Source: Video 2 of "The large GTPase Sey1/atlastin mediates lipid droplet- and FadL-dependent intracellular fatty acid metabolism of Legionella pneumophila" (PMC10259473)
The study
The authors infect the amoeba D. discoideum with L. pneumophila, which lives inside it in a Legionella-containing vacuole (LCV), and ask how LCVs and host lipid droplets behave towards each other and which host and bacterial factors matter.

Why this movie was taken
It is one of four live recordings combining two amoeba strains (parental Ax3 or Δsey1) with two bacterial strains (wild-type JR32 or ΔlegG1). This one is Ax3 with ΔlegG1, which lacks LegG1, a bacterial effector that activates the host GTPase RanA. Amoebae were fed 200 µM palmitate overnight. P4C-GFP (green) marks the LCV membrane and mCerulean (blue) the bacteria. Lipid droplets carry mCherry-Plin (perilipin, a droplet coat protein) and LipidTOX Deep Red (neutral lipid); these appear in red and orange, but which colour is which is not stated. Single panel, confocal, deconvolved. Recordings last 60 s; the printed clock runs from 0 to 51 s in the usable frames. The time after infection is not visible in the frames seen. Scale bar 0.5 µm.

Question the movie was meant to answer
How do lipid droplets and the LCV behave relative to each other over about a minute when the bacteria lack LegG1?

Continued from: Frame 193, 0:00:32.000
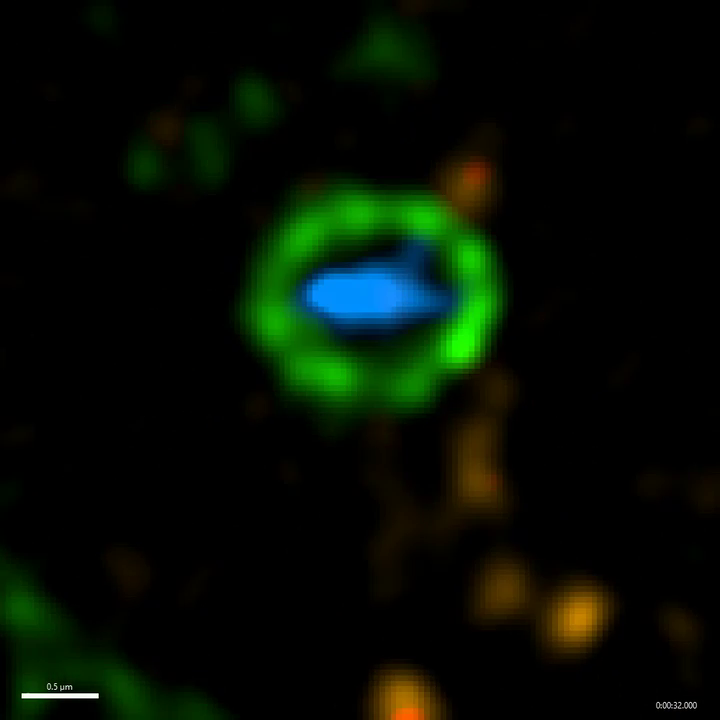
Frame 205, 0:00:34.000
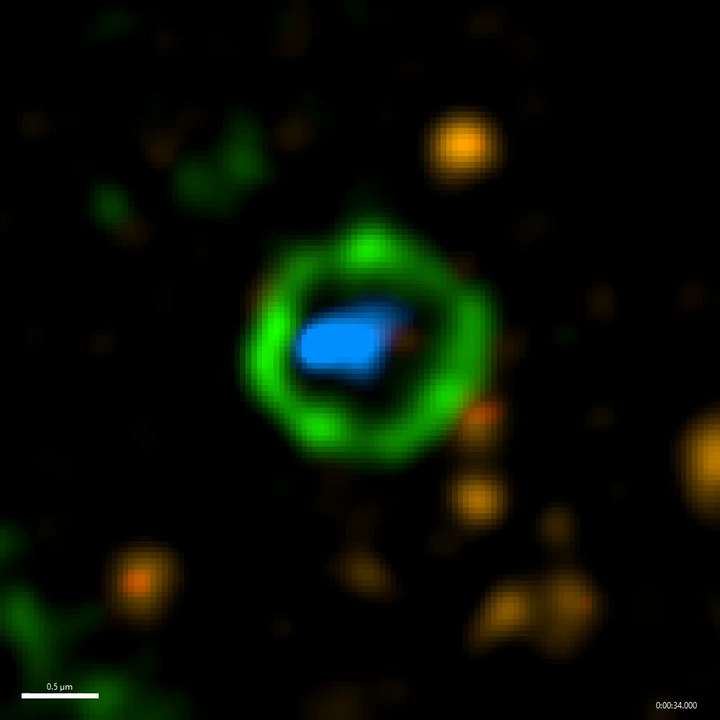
The LCV swaps one droplet contact for another, so without LegG1 single contacts still look brief. The droplet that had followed the vacuole parts from it: by 33 s a brighter droplet, probably the same one, lies at least 0.2 µm off the rim. The vacuole then moves about 0.25 µm away while this droplet stays put, widening the gap to more than 0.4 µm. Any tether at 32 s was weak or short-lived, and the shared motion may have been flow.

On the opposite side, a small spot dominated by one droplet marker touches the P4C rim at 33 s. By 34 s it appears as part of a droplet still abutting the membrane after moving roughly with the LCV, with a second droplet lined up behind it. Attachment is possible, but the LCV was also moving toward that side and could be pushing them.

The P4C ring stays closed. The bacterium shortens to about 0.8 µm and loses its prongs, supporting tilt over division. Dim droplet signal inside the rim is no stronger than the brighter background specks, so it is poor evidence of entry.

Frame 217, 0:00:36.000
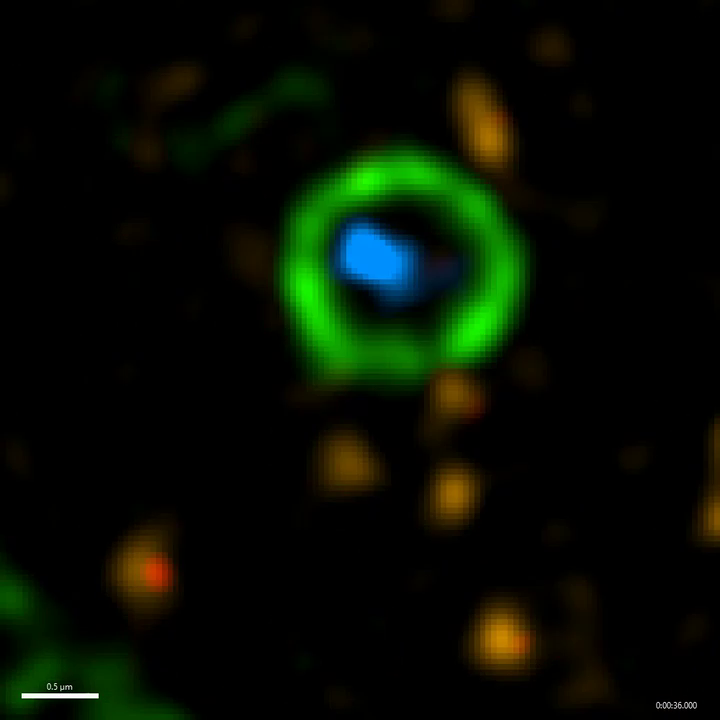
The LCV pulls away from its newest contact droplet, yet the droplet follows, which favours weak attachment or shared flow over the pushing suggested earlier. The vacuole almost pauses until 35 s, then jumps about 0.6 µm in one second, mostly away from this droplet. The droplet trails by about 0.3 µm and still borders the P4C rim at 36 s, on a shifted part of it. Contact has therefore probably lasted about 3 s.

The separate droplet behind it also moves about 0.2 µm the same way, and a droplet ahead stays within roughly 0.1 to 0.2 µm of the rim, so local flow without tethers remains plausible. The nearby P4C-positive membrane shifts similarly, while the probable plasma membrane hardly moves.

The bacterium shortens, then lengthens inside a closed rim, probably tilting. A dim droplet-marker spot stays on the same side of the lumen from 33 to 36 s, which a random speck might not do. It shifts by about 0.1 µm relative to the vacuole, though, and has faded to the level of ordinary background specks by 36 s. Out-of-plane signal explains it at least as well as a droplet in the lumen, and entry is unproven.

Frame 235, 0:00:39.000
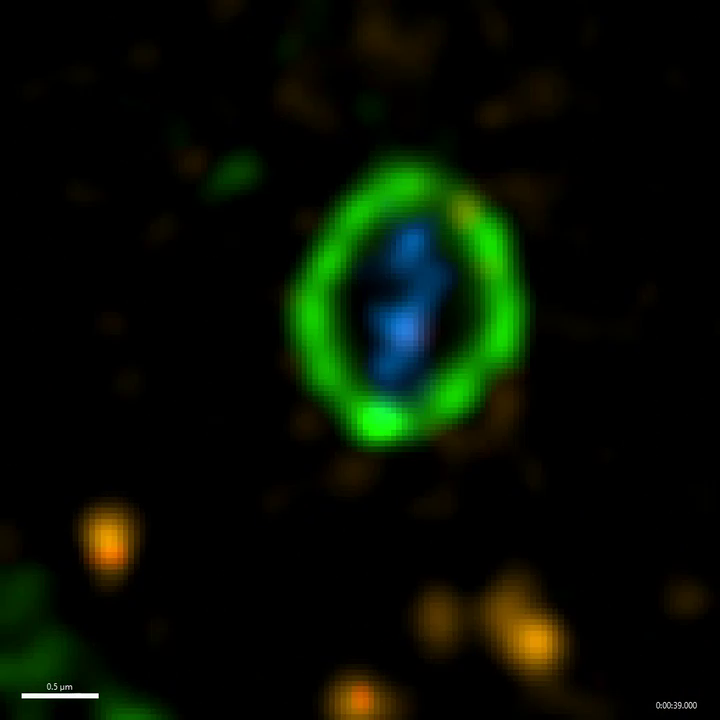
The LCV stops travelling and mostly turns, while its clear droplet neighbours fall away, so without LegG1 contact again ends within seconds. The contact droplet stays near its old position at 37 s but lies about 0.15 µm off the P4C rim. By 38 s it and its neighbours are no longer in view, and the nearest bright droplets are about 1 µm away. Leaving the focal plane explains this better than travel, since the vacuole itself drifts only 0.1 to 0.3 µm per second.

The bacterium becomes an oblique rod about 1 µm long, then swings roughly 45° in the plane by 39 s. A bright P4C patch near one end swings the same way, which suggests bacterium and vacuole turn together. The rim ends closed and oval along the rod. The rod's dim middle at 38 s and irregular fading at 39 s are probably depth effects rather than division or lysis.

At 39 s, dim droplet signal borders the rim and a small spot overlaps it: possible new contacts, not secure ones.

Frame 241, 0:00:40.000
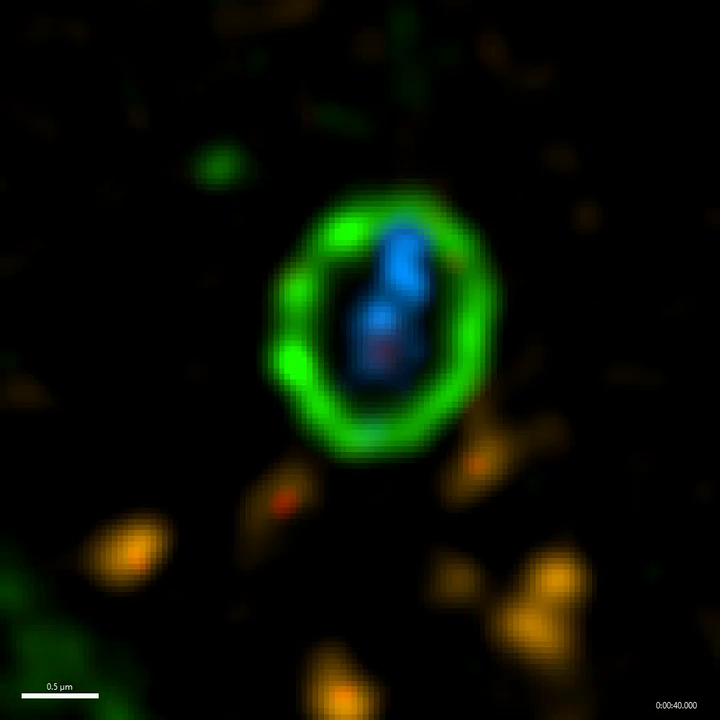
The LCV drifts about 0.2 µm toward its droplet neighbours, and two droplets now lie close to it, but neither is securely docked. The dim droplet signal that bordered the rim at 39 s gives way to a clearer droplet, both markers visible, whose body sits about 0.1 µm off and whose faint extension touches the P4C-positive membrane. A second, also carrying both markers, lies about as close on another stretch of the rim. Both probably came largely into focus. The clustered droplets beyond shift roughly the opposite way to the vacuole, so one shared flow or tether does not explain this approach.

The rod keeps nearly the same axis, while the bright P4C patch at one end is gone and others appear along the side; this weakens my view that bacterium and vacuole turn together. The bacterium brightens into two segments, as before when such lobes vanished, so division remains unsupported. A faint droplet-marker spot again overlaps it, still no proof of entry. The rim spot fades.

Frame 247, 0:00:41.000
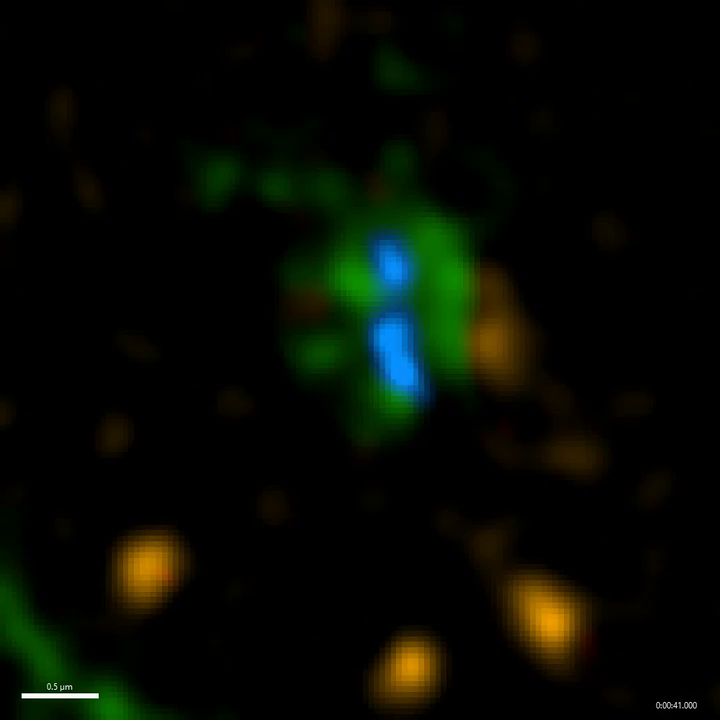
The LCV probably shifts in depth, so the plane now grazes its cap, and a lipid droplet appears in close apposition to it. The vacuole hardly travels, yet its P4C rim goes from a bright closed ring to dim, broad patches within a second. Earlier patchy phases recovered into a closed ring, so rupture or loss of PtdIns(4)P is less likely. The bacterium stays sharp and bright, which suggests it lies close to this cap membrane.

The droplet, about 0.8 µm long, borders the P4C-positive membrane. It could be the one with the faint extension at 40 s, moved along the vacuole, but a different droplet coming into focus fits as well. The other close neighbour has gone from view, and farther droplets move or regroup independently, again without a shared tether.

The bacterium's two segments are now separated by a clearer dark gap. Its persistence makes a real constriction slightly more plausible, but tilt or uneven mCerulean remain possible, and one second is far too short to show division. The droplet-marker spot overlapping the bacterium disappears, weakening the case for entry.

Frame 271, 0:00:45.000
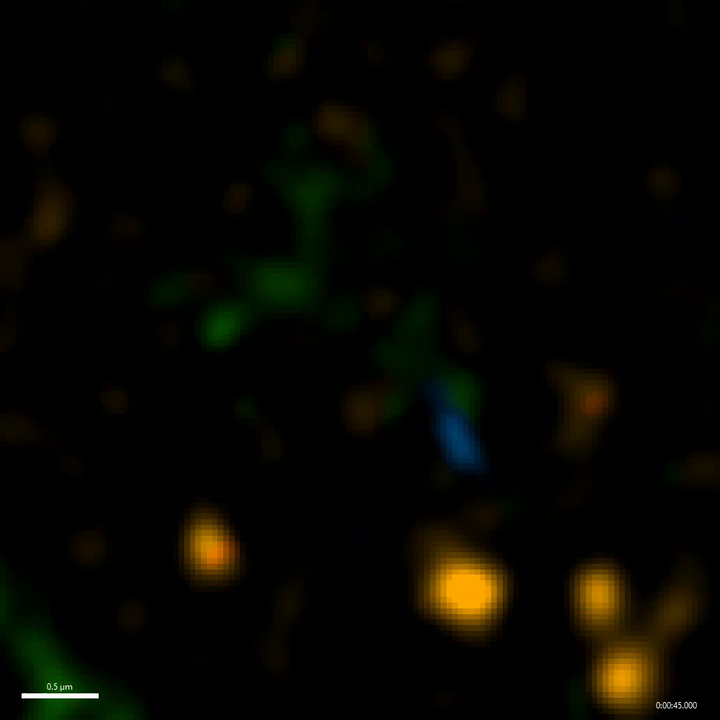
The LCV probably sinks or tilts out of the imaged plane, ending the view of its membrane contacts. At 43 s P4C-GFP still surrounds a bright bacterium, but by 45 s both the P4C and mCerulean signals have faded to faint remnants. Nearby droplets stay bright, so bleaching or a general loss of focus explains this poorly. A depth shift of the LCV fits best, as in earlier patchy phases; rupture cannot be excluded until a closed ring returns.

Before that, a droplet, probably the one seen at 41 s, sits compact against the rim at 42 s. By 43 s it has moved about 0.1 to 0.15 µm off, beside a second unattached droplet, so without LegG1 this contact too looks brief. From 44 s the rim is too faint to judge docking.

The bacterium's two segments become one continuous tapered body at 43 s, so the dark gap I thought might be a constriction was more likely tilt or depth.

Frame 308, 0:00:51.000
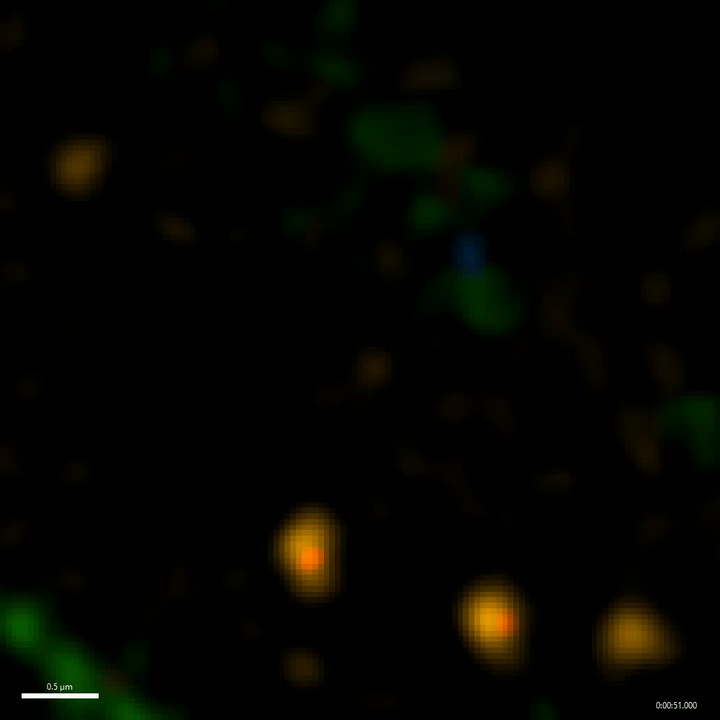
The LCV probably bobs through the focal plane and ends well clear of any bright droplet. mCerulean is almost absent at 46 s. Split P4C-positive strands and two small mCerulean spots appear by 48 s, then at 49 s a bright, broad P4C patch lies over a rod about 1.4 µm long. Both signals fade again within a second. The probable plasma membrane and several droplets stay bright, which favours depth or tilt over bleaching. The return at 49 s shows that PtdIns(4)P and the bacterium were not lost, though no closed ring reappears to rule out rupture.

At 49 s the nearest bright droplet is more than 1 µm from the patch. Only a small dim spot touches its edge, for one second, which is weak evidence of contact. One droplet moves about 0.7 µm from 49 to 51 s without docking, so droplets remain mobile. Contacts without LegG1 looked repeated but brief; whether LegG1 changes that needs comparison with JR32.

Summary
*Legionella* lives in a host vacuole whose PtdIns(4)P-rich membrane binds P4C-GFP. Host droplets, which store neutral lipid under a perilipin-bearing surface, move in the surrounding cytosol and could supply fatty acids, although droplets induced with palmitate did not rescue bacterial growth in macrophages [PMC10883544]. At 0 s a closed LCV holds one bacterium, with the clear droplets mostly detached. From 2 to 11 s droplet signal stays at the membrane as the LCV moves, as one attached droplet or by exchange. From 12 to 27 s the nearest droplets mostly stay 0.1 to 0.5 µm away, closest at 12 to 14 and 26 to 27 s. Further contacts appear at 28, 32, 33 to 36 and 41 to 42 s. The LCV moves in bursts, including about 1 µm between 28 and 29 s, then partly returns. Its steps add up to roughly 9 µm by 43 s, some of it from tilt, but it ends only about 0.5 µm from its start. The bacterium repeatedly changes its apparent length and orientation. Recurring closed rims, at 12, 20, 32, 36 and 39 s, make earlier rupture unlikely. After 43 s the LCV mostly leaves focus and does not return as a ring by 56 s, so its final contacts and integrity are unknown.

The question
This movie answers partly. Without LegG1, droplets still reach the LCV, but most contacts last seconds and change partners. A droplet abuts the membrane at 2 s, and one probably follows the moving LCV from 33 to 36 s, then separates at 37 s. The separation at 29 s shows that droplets do not stay as a fixed group. The run from 2 to 11 s could be one attached droplet, so tethering is not excluded. In the paper's companion Ax3 recording with JR32, droplets lie at the P4C rim in almost every second from 33 to 56 s. That is more sustained than here, but several times more of that field is droplet and each recording is one vacuole, so this hints at a LegG1 effect without showing it. One plane at one-second sampling cannot separate docking, flow and depth changes. No secure entry or fusion appears.

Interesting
1. The LCV jolts back and forth in bursts (8 to 9, 10 to 11, 28 to 29, 35 to 36 s) with little net travel. In other work, sampled every 15 s, LCVs lacking LegG1 moved 3 to 4 times more slowly than wild type and almost stalled [PMC3777869]. Here one-second steps average about 0.24 µm, the same as in the JR32 recording, so fast jolting probably does not need LegG1 and may come mainly from local flow. I am fairly sure of the bursts, not their cause. Fast 3D tracking with labelled microtubules and inert particles, with and without nocodazole, would test it.

2. The bacterium occupies little of a roomy vacuole in several sections (0, 14, 36 s) and reorients. It may turn freely in the lumen or be carried by a rolling LCV; shifting P4C patches do not decide. Confidence is moderate. Volumetric imaging with a bacterial-pole marker and a fixed mark on the membrane would help.

3. One droplet marker often forms a compact, off-centre spot within the other (14, 36, 51 s). This could mean uneven perilipin coating or overlapping droplets. The spots sit only about 0.07 µm off centre and lean toward one side of the image overall, so a small channel offset probably contributes. Confidence is low. Multicolour beads, marker swaps and super-resolution imaging would test it.

